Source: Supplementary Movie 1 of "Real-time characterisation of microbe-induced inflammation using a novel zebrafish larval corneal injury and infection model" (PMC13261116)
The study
The authors scratch the cornea of living, anaesthetised zebrafish larvae (3 days post-fertilisation), held in a custom agarose mould, and follow epithelial and immune cells by live imaging. They also test added inflammatory mediators and bacteria.

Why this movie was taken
It is part of the basic description of the corneal injury; no mediator or bacterium is mentioned for this movie. In the standard procedure the left cornea gets ten linear limbus-to-limbus scratches with a 30G needle dipped in 20% ethanol. The larva is Tg(K19:GFP; LysC:mTurquoise): basal epithelial cells are shown green and neutrophils red (a display colour; the reporter is mTurquoise). The pigmented iris is the authors' landmark for the boundaries of the cornea. Single widefield view, one image per minute for 30 min, with a clock printed in minutes. The exact delay between injury and minute 0 is not stated. Scale bar 250 µm.

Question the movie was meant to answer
What do basal epithelial cells and neutrophils do in and around the injured cornea during the imaging period, and when?

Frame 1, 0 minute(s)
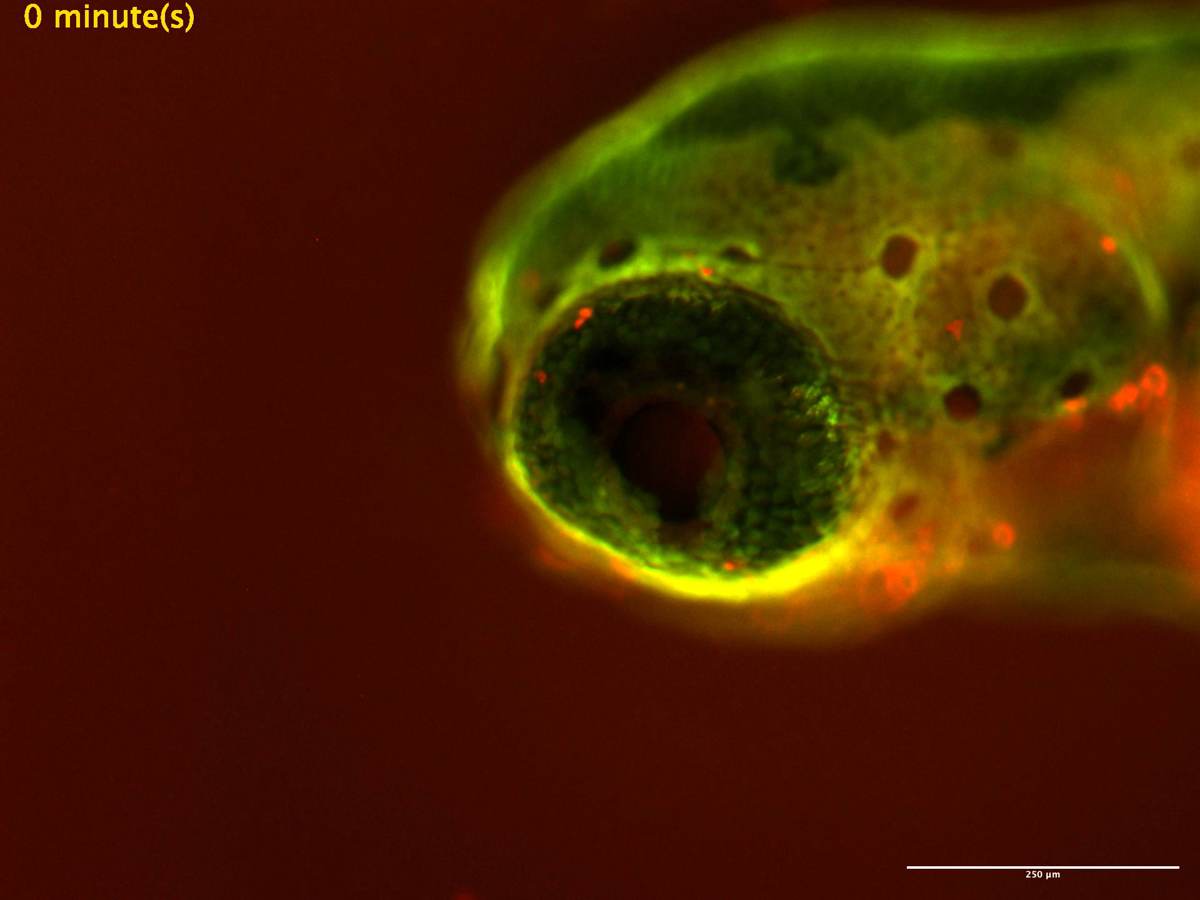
The larval cornea is faced by a thin, transparent, avascular epithelium over the lens and iris, continuous at the limbus with the skin of the head. In zebrafish at this age, a superficial layer seals the surface while basal cells anchor it and can migrate to cover gaps. Neutrophils patrol tissues and blood, and must reach the cornea from its margin. Scratching breaks this barrier, releasing damage signals; the movie asks how quickly basal cells rearrange and neutrophils arrive.

At minute 0, already some unstated time after injury, K19:GFP basal cells form a mosaic over the peripheral iris, especially caudally and ventrally. They are missing from an irregular area up to roughly 150 µm across, which takes in the pupil, a notch ventral to it and the iris rostrodorsal to it. Signal there is no higher than outside the larva, and the rostroventral border is sharp and straight beside well-resolved cells, so this part is probably denuded; dorsally, defocus on the curved eye could exaggerate the gap. Cells near the caudal limbus look brighter and irregular, beside fine lines in the adjoining skin, and are probably scratched or wrinkled.

LysC-positive neutrophils are sparse at the eye: a small rostrodorsal cluster, one cell nearby, and single cells at the dorsal and ventral margins. None is evident over the pupil. More lie ventrally and caudally in the head, a possible source of recruits. One frame cannot show whether those at the limbus were recruited or resident.

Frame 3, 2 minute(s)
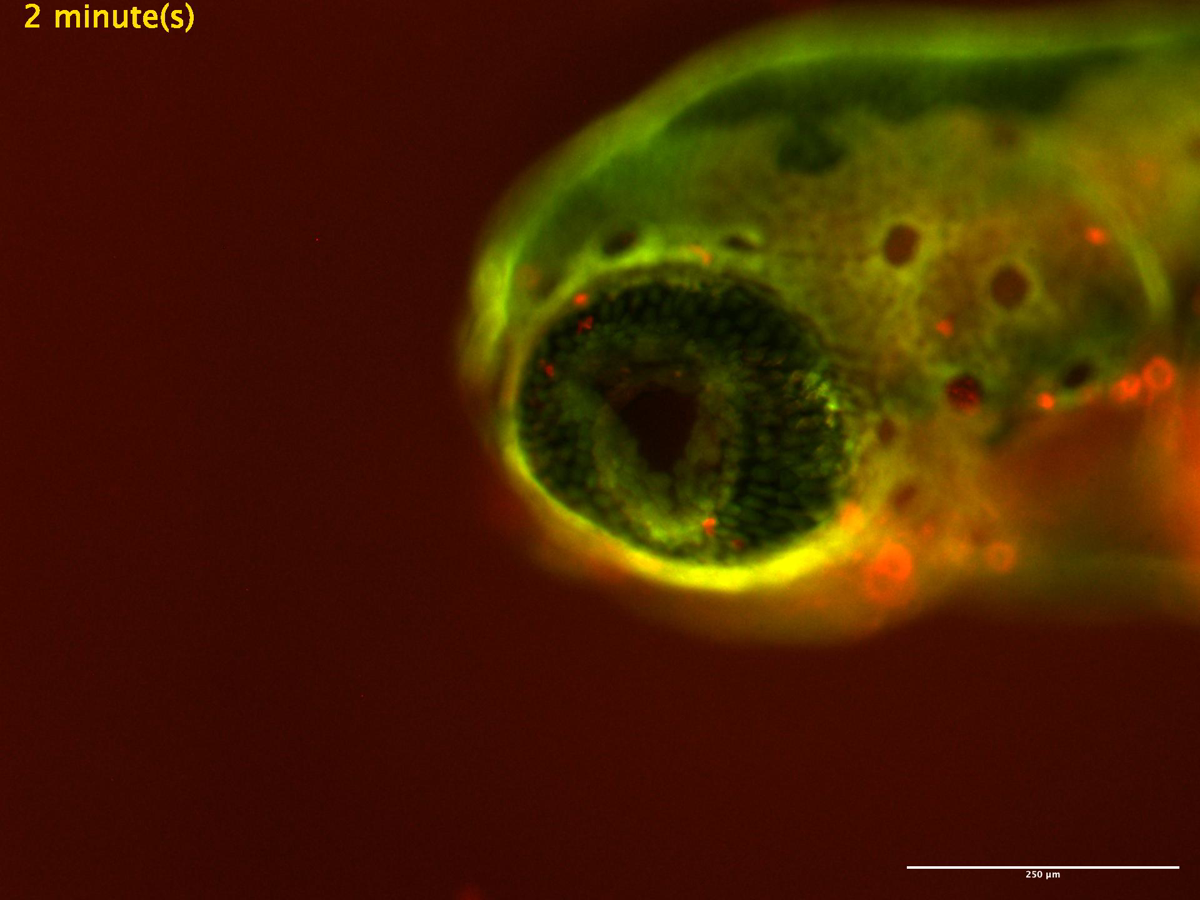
Basal epithelial cells are rapidly closing a central corneal gap, moving inward as a sheet from all sides. By minute 2 the bare area has lost roughly 70% of its extent: the rostrodorsal iris and the ventral notch are covered, and the remaining clearing is roughly triangular, some 75-85 µm across, within the pupil. Straight edges crossing a round pupil support a true wound margin over dim signal. Basal cells behind the fronts travel about 5-8 µm per minute, fastest caudally, where they look elongated and aligned toward the pupil, as expected if leaders crawl and followers stretch behind. The ventral corner retreats faster, about 40 µm, because the rostral and caudal fronts meet there like a zipper. The dorsal edge also seems to outrun its followers, so thin or defocused cells coming into view probably add to it. In larval skin, osmotic and electrical cues can trigger such migration within minutes (PMC7721437), long before proliferation could contribute.

Neutrophils move too. Allowing for a small head shift, the ventral cell travels about 35 µm inward, with a fainter one now behind it, while the rostrodorsal pair separates, one stepping onto the cornea. This is probably early recruitment; the dorsal limbal cell barely moves.

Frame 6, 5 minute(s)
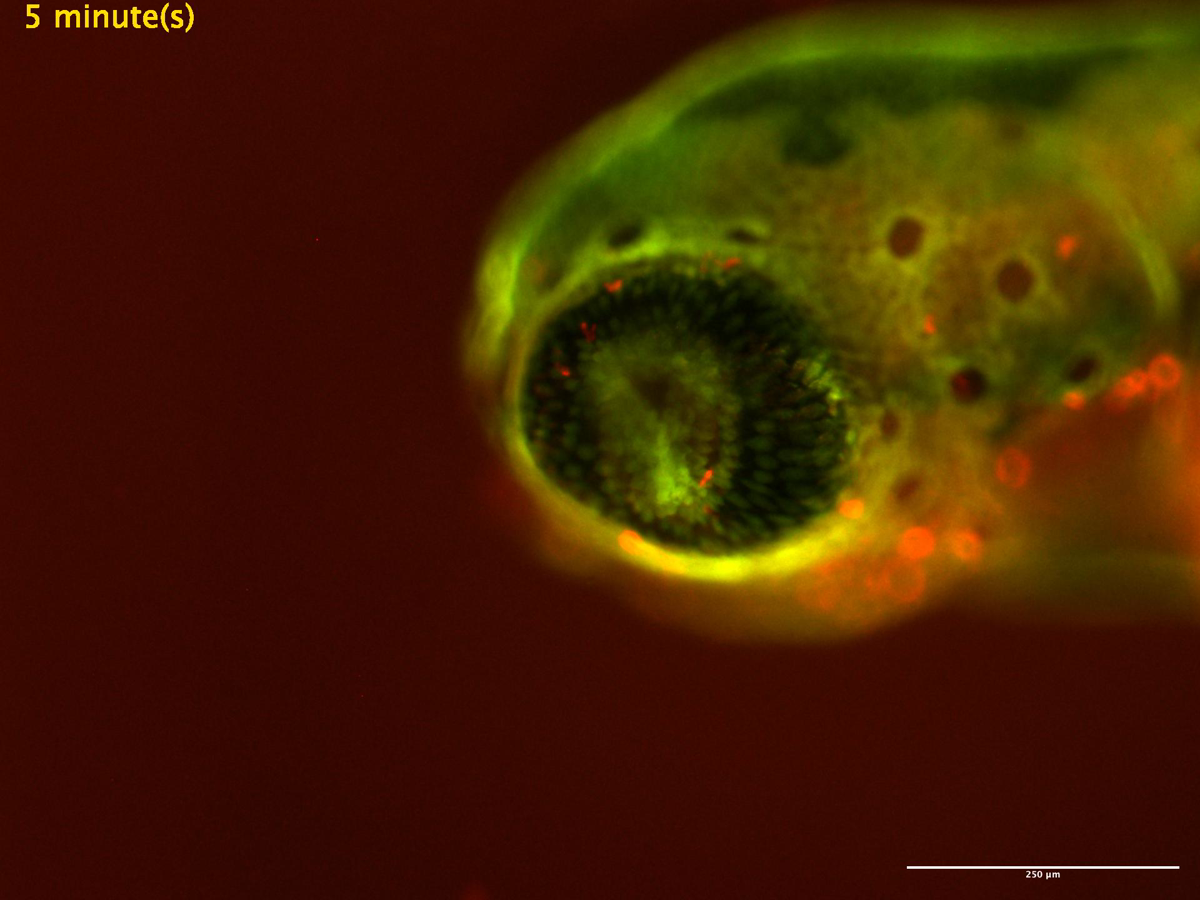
Basal epithelial cells have almost closed the central gap, and progressive shrinkage while peripheral cells stay resolved argues further for a real wound margin. From roughly 80 µm across, the clearing narrows to a dim patch some 35-40 µm wide, so opposing fronts together cover about 15 µm per minute. Closure is uneven: the ventral corner seals first as the rostral and caudal fronts meet, leaving the last opening dorsally over the pupil. A bright K19:GFP wedge builds there, probably because converging cells crowd or overlap; three minutes is too short for much new reporter. Caudal cells remain elongated toward the pupil, consistent with collective crawling, though an actin purse-string could contribute unseen.

The ventral neutrophil elongates and travels about 35 µm inward beside this seam, a typical crawling speed. Two rostral cells drift inward more slowly, while the most dorsal of that group and the dorsal limbal cell, now mobile, travel caudally along the margin, perhaps searching. Recruitment remains light, well behind epithelial closure.

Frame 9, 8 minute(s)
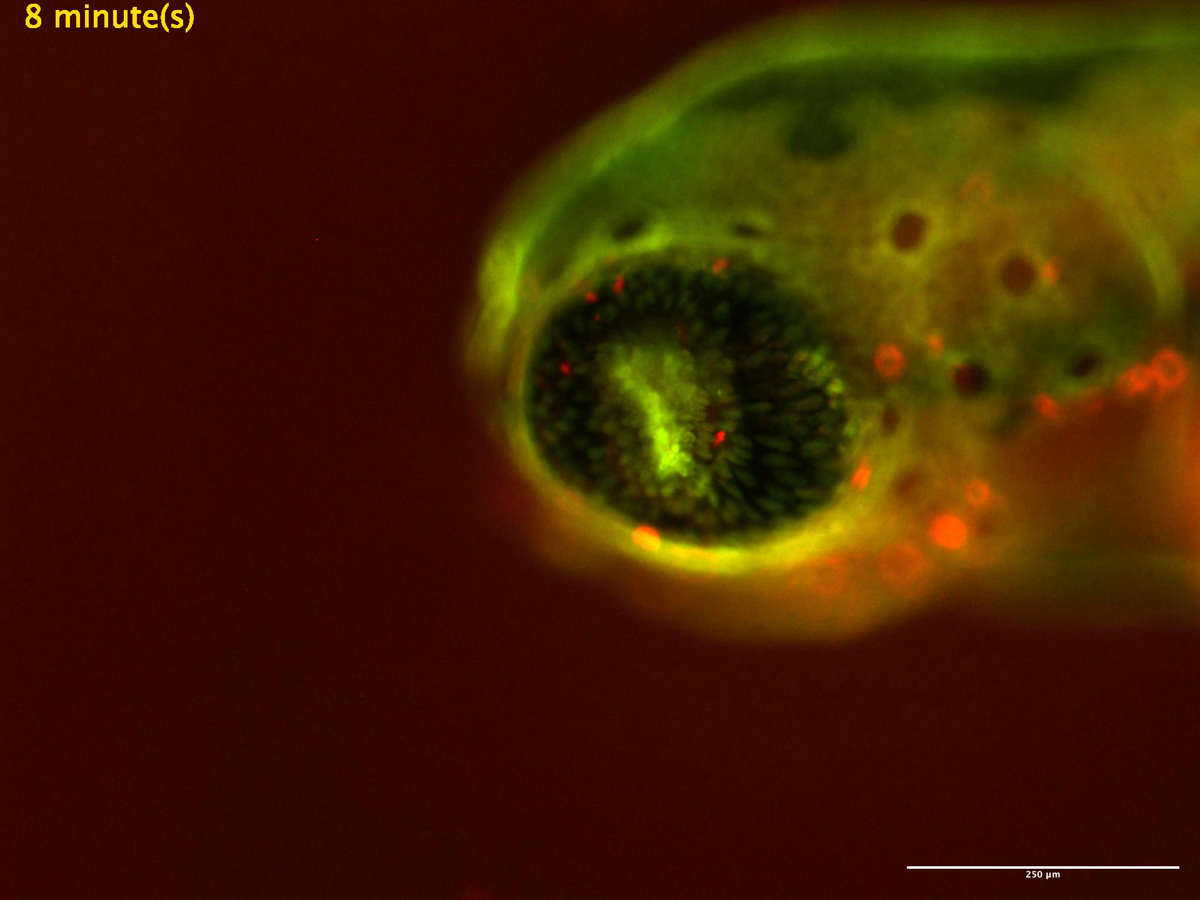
The basal epithelium finishes covering the central cornea and then compresses along the line where its fronts meet. The remaining dorsal clearing dims at minute 6 and is no longer resolved by minute 7, while the ventral K19:GFP wedge becomes a ridge roughly 110 µm long running rostrodorsally. This zipper-like order supports earlier evidence for converging fronts. Brightening this fast probably means cells crowding or piling up rather than making more reporter, although a focus change may add to it. The surrounding patch also narrows and caudal cells stay elongated, so inward movement apparently outlasts visible closure. Coverage does not prove the barrier is restored.

The ventral neutrophil alternates between compact and stretched shapes, crawling about 30 µm dorsally beside the ridge rather than into it. A dim cell probably enters from the dorsal limbus, but one rostral cell reverses toward the margin while its neighbours barely move. Another travels dorsally along the caudal limbus. Recruitment therefore remains sparse and exploratory, and closure does not depend on a large neutrophil influx.

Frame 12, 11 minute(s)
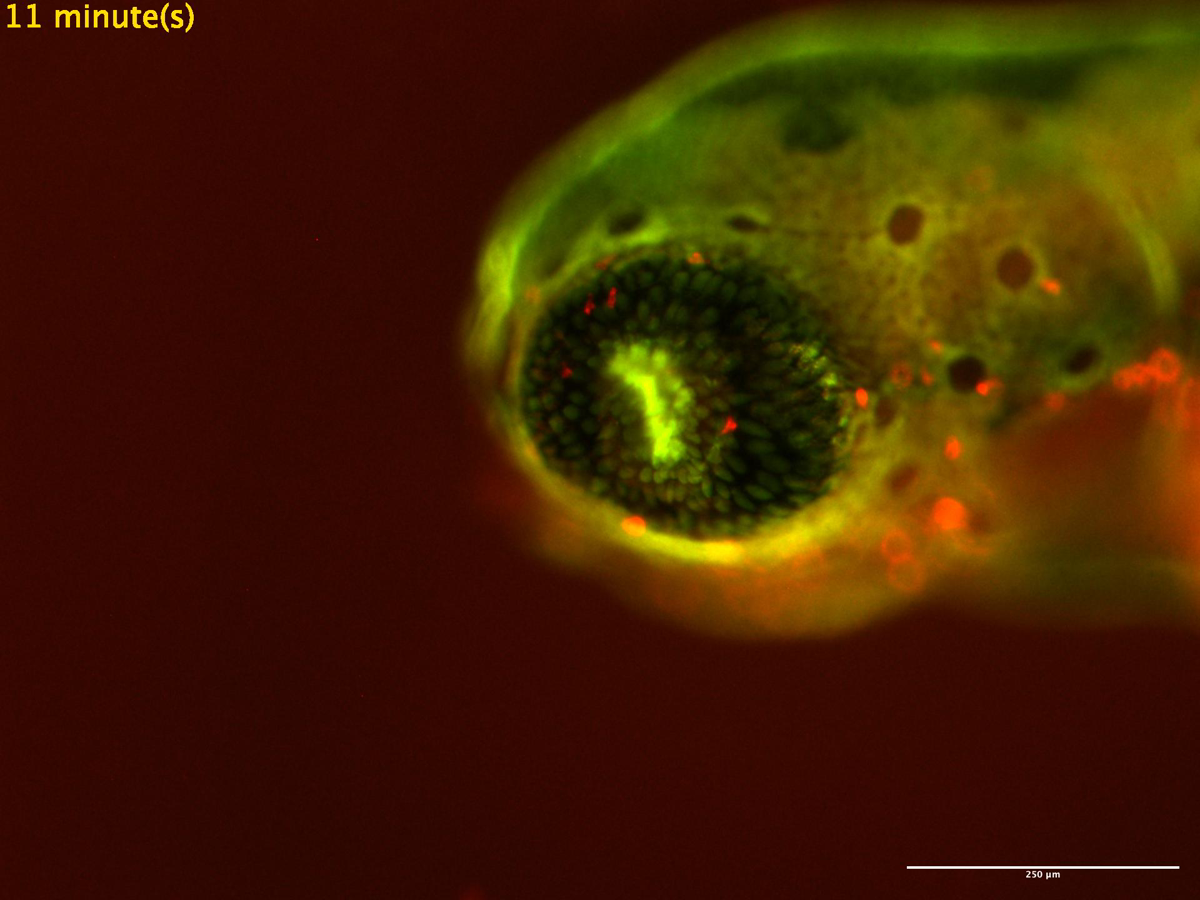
The basal epithelium finishes converging, its inward movement slowing after visible closure. K19:GFP cells still move toward the centre, but at only about 2-3 µm per minute, against 6-8 during closure, and the central patch narrows by less than a tenth. Its diffuse dorsal part nevertheless becomes bright and lumpy, extending the bright ridge dorsally to about 120 µm. The last inward crawling probably packs or stacks cells there, although sharper focus from minute 9 exaggerates the brightening. Caudoventral cells still stretch toward the mound, whereas dorsal and rostral cells now resolve as a rounder mosaic, so part of the dimness there earlier was probably focus. In lacerated larval tail fins, basal cells likewise stop migrating within about 15-20 minutes of injury (PMC7721437).

The central neutrophil slows, ending only about 10-15 µm from its start, and extends several protrusions beside the mound, perhaps sampling local cues. The rostrodorsal pair steps about 15-20 µm inward, but the dorsal limbal cell crawls rostrally along the margin. Behind the eye, two neutrophils approach at roughly 13-20 µm per minute, while another climbs the caudal limbus dorsally by about 65 µm, the fastest sustained crawl of this interval. Damaged epithelium there may be attracting them, but none visibly enters the cornea from that side.

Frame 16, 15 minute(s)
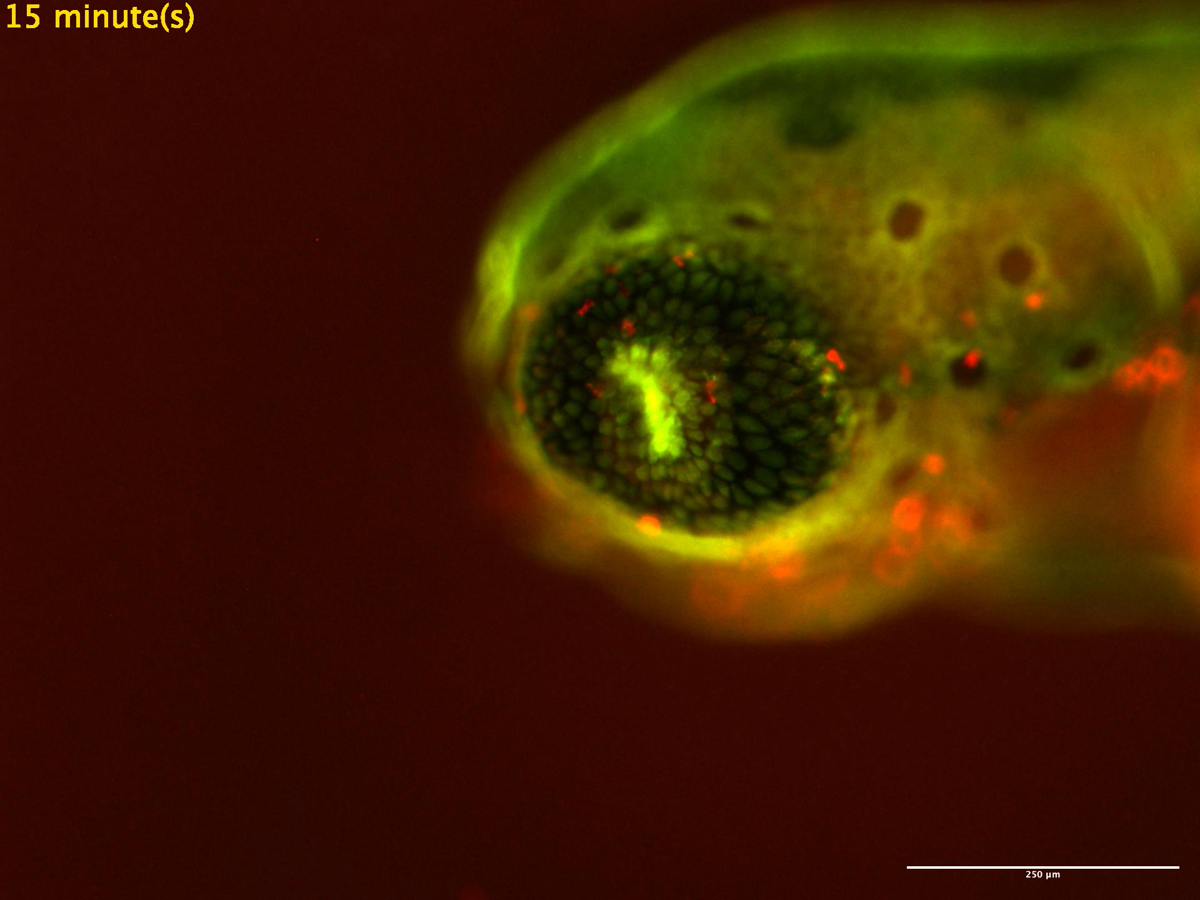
The basal epithelium has come to rest after its rapid closure. Net inward movement falls below 1 µm per minute from about minute 11 and is not detectable by minute 15, and the K19:GFP ridge keeps nearly the same length and place, so large-scale convergence has ended rather than merely slowed. Small, closely packed cells surround it while larger ones cover the periphery, supporting the idea that cells crowded centrally; caudoventral cells remain elongated toward the ridge. This may be a crowded sheet resisting further inward crawling, or the migratory signal may have faded; small unresolved rearrangements could continue.

Neutrophils now become the more active population. The cell on the mound's caudal flank first edges closer, then stretches and crawls dorsally alongside it, ending about 35 µm away and moving mostly after minute 13. One of the rostrodorsal pair and the fainter rostral cell each move about 35 µm toward the mound, so three approach from different sides, probably following local damage cues. Another advances about 40 µm dorsally and rostrally to the irregular caudal limbal epithelium, strengthening the suggestion that this edge attracts cells, and one climbs the rostral limbus by a similar distance without entering. Yet the other rostrodorsal cell barely moves and numbers stay low: this is redistribution more than mass influx.

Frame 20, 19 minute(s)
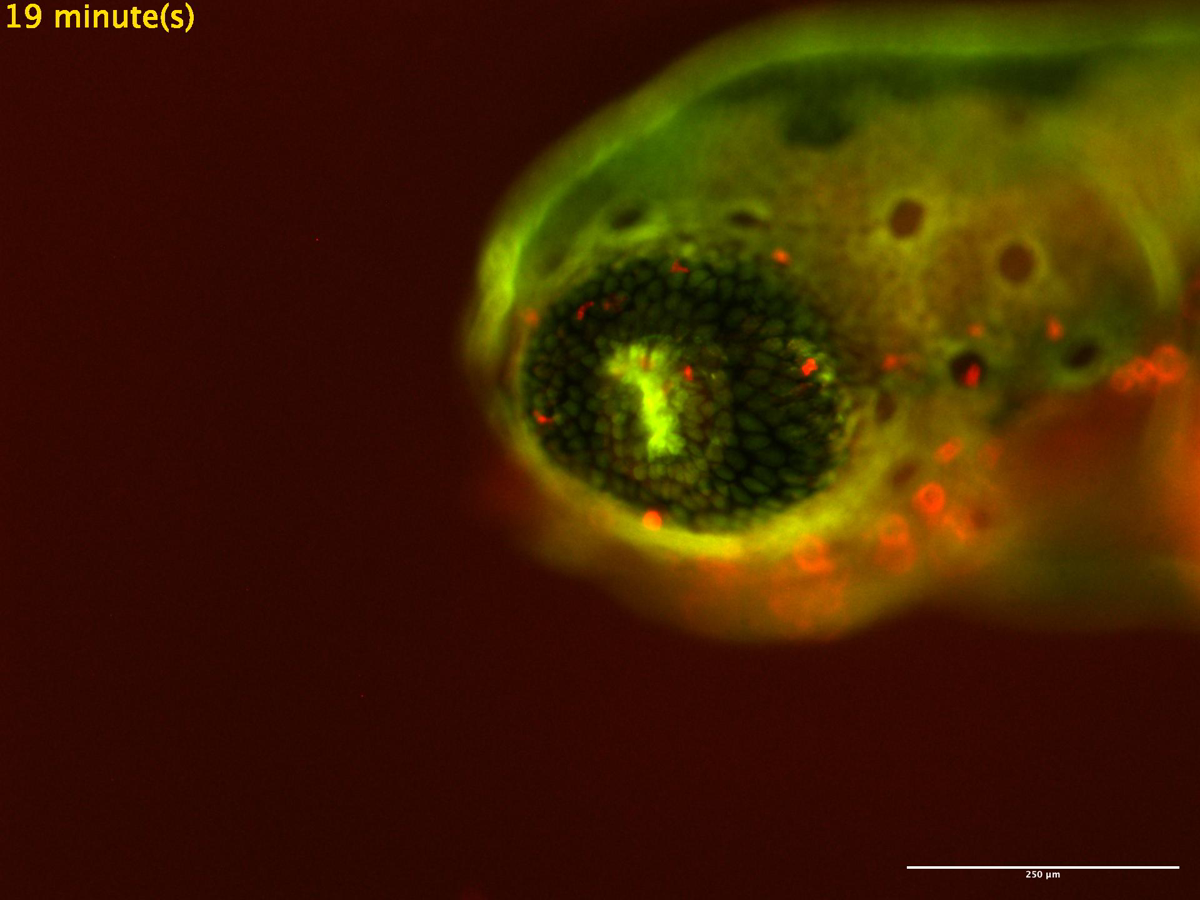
The epithelial repair holds its new shape while neutrophils reach its centre. The K19:GFP ridge barely changes in length or position and no net inward movement is measurable, yet the caudoventral basal cells stay elongated toward it, so they have stopped without regaining a resting shape.

The neutrophil dorsal to the ridge crawls about 35-40 µm and overlaps its dorsal end by minutes 18-19. The caudal-flank cell stretches, travels roughly 25 µm toward the same region, then rounds up and stalls after minute 17. They still lie about 40 µm apart, so they converge without meeting. A local attractant, perhaps from stressed or dying cells packed there, could draw both, but this view cannot show whether they lie within or above the epithelium. Not every cell is held: another neutrophil appears beside the flank cell at minute 16 and seems to crawl dorsally away, about 30 µm per minute, until lost after minute 18.

The caudal limbal neutrophil moves about 25 µm onto the cornea, the first clear entry from that side. A dim one moves in from the rostrodorsal margin by about 35 µm and one edges in rostrally, while another appears near the dorsocaudal limbus at minute 16 and travels rostrally at about 13 µm per minute. The faint rostral cell reaches the ridge's edge and is lost against its glare. Entry is rising modestly, well after closure.

